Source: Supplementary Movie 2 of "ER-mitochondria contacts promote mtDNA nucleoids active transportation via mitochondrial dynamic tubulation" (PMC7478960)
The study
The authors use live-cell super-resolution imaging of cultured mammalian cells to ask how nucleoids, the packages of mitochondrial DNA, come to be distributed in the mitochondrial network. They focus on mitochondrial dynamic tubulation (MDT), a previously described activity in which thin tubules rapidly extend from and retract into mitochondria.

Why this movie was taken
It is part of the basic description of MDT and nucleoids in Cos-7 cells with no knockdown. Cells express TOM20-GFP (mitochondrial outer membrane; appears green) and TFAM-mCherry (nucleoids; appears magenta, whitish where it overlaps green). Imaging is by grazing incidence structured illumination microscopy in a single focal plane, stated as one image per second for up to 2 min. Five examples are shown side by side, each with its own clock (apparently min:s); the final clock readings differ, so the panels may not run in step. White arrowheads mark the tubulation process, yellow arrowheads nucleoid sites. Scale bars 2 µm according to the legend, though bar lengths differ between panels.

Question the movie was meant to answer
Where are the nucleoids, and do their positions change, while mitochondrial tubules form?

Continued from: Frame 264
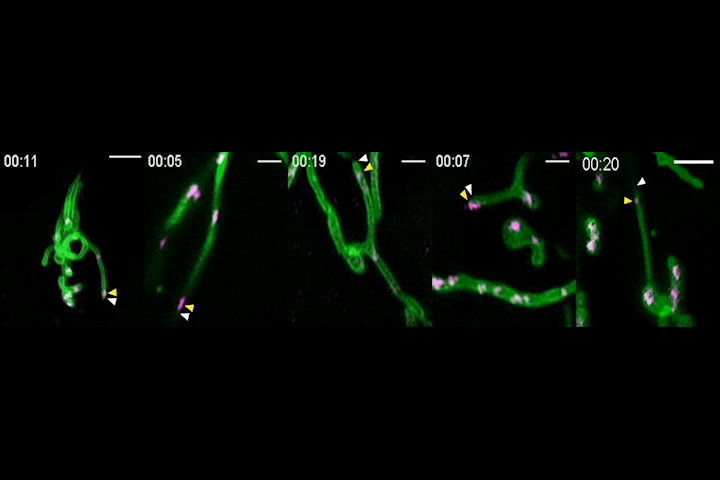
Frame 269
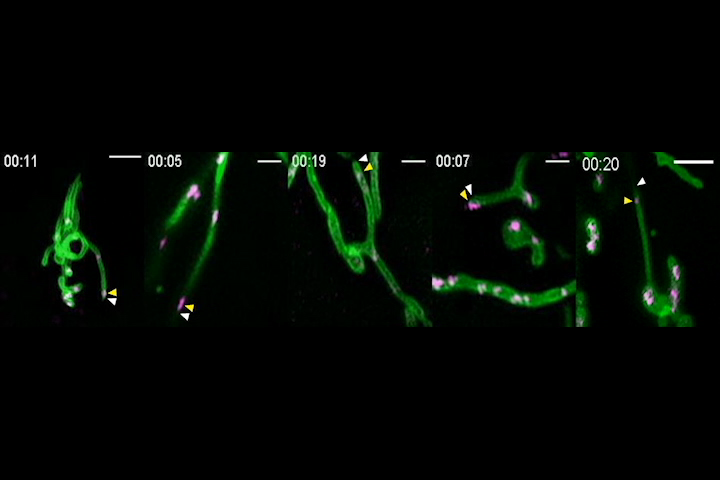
The mitochondria and nucleoids do not change, and the clocks still read 00:11, 00:05, 00:19, 00:07 and 00:20. No biological time has passed, so this cannot show whether the tubules have stopped or the nucleoids have settled.

The held view does let the travelling nucleoids be compared with those left behind. In the fifth example, the leading TFAM focus is small beside the cluster at the tubule's base, so probably only a small share of the local mtDNA has gone out, perhaps a single nucleoid. Its present faintness is a poor guide to DNA content, because the same focus was roughly twice as bright until about 00:12 while the base cluster has stayed bright, which fits the outer tubule leaving the focal plane. A small nucleoid might enter a narrow tubule more easily, but the fourth example argues against a strict size limit, because the TFAM signal at its tip is about as large as that left in the parent's end beyond the branch. How nucleoids are held by inner membrane may therefore matter more than their size, which remains a guess.

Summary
Mitochondria store their DNA in TFAM-packed nucleoids inside the inner membrane, so a nucleoid can move into new territory when membrane and matrix are drawn out with it. In all five examples, a tubule emerged or lengthened at a site marked beside a nucleoid within the first 1–4 s. Directed growth fits pulling by motors along microtubules, known from other work but not labelled here. Nucleoids followed with differing delays. In the second example, the tip left its nucleoid at the base at 00:01; a nucleoid was nearly 5 µm farther out by 00:03 and close to the marked tip by 00:05. In the fifth, the leading nucleoid trailed 2.7 µm behind at 00:12 and moved about 2 µm outward by 00:16. In both, faint membrane runs on beyond the late marked tips, so the true gaps are uncertain. In the first and fourth, nucleoids came to or near the tips by 00:11 and 00:07. The third carried elongated TFAM signal close behind its tip by 00:15. Other nucleoids stayed behind, so tubulation spread mtDNA apart. No marked tubule clearly retracted or fused.

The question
The movie answers it partly. Nucleoids lie at or near the sites where tubules emerge (clocks 00:00 and 00:04 | 00:01 | 00:03 | 00:02 | 00:04), and their positions do change: they enter the tubules and travel micrometres outward (00:00 to 00:11 in the first example; 00:02 to 00:05 in the second; 00:12 to 00:16 in the fifth). Transport is well supported, although identity between frames is inferred, especially in the second example's fast jumps. The movie cannot show how often tubules form near nucleoids, because these five were selected, nor whether nucleoids help start tubulation. It also lacks motor labels and perturbation, and one focal plane can hide foci and tubule tips.

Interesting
First, a nucleoid can go on moving after its tip nearly stops (first example, 00:08–00:11: about 0.5 µm along a tubule that hardly lengthens; the fourth at 00:06–00:07 is similar). Passive attachment to the tip cannot explain this; matrix inflow or separate pulling near the nucleoid could. The movement is fairly sure, the cause is not. In the fifth example the wider membrane ends near the leading nucleoid at 00:12, with a thin TOM20 process ahead; about a fifth of tubules in Cos-7 cells draw out outer membrane without matrix in other work [PMC10998583]. Imaging matrix and inner-membrane markers with KIF5B and TFAM in several focal planes, then removing the motor acutely during extension, would help separate these.

Second, nucleoids are partitioned: in the fifth example some travel while neighbours remain at the base, and in the fourth some remain in the parent's end beyond the branch. Inner-membrane tethering might decide which go. The separation is clear; the tethering is a guess. Photoactivating individual nucleoids, and disrupting cristae organisation, would test it.

Third, the fourth example's rounded mitochondrion keeps nucleoids in its body and neck without tubulating through 00:07. A nearby nucleoid is therefore probably not sufficient, at least over 7 s. Counting tubule starts at nucleoid-positive and matched nucleoid-free sites, and in mtDNA-depleted cells, would test whether nucleoids matter.

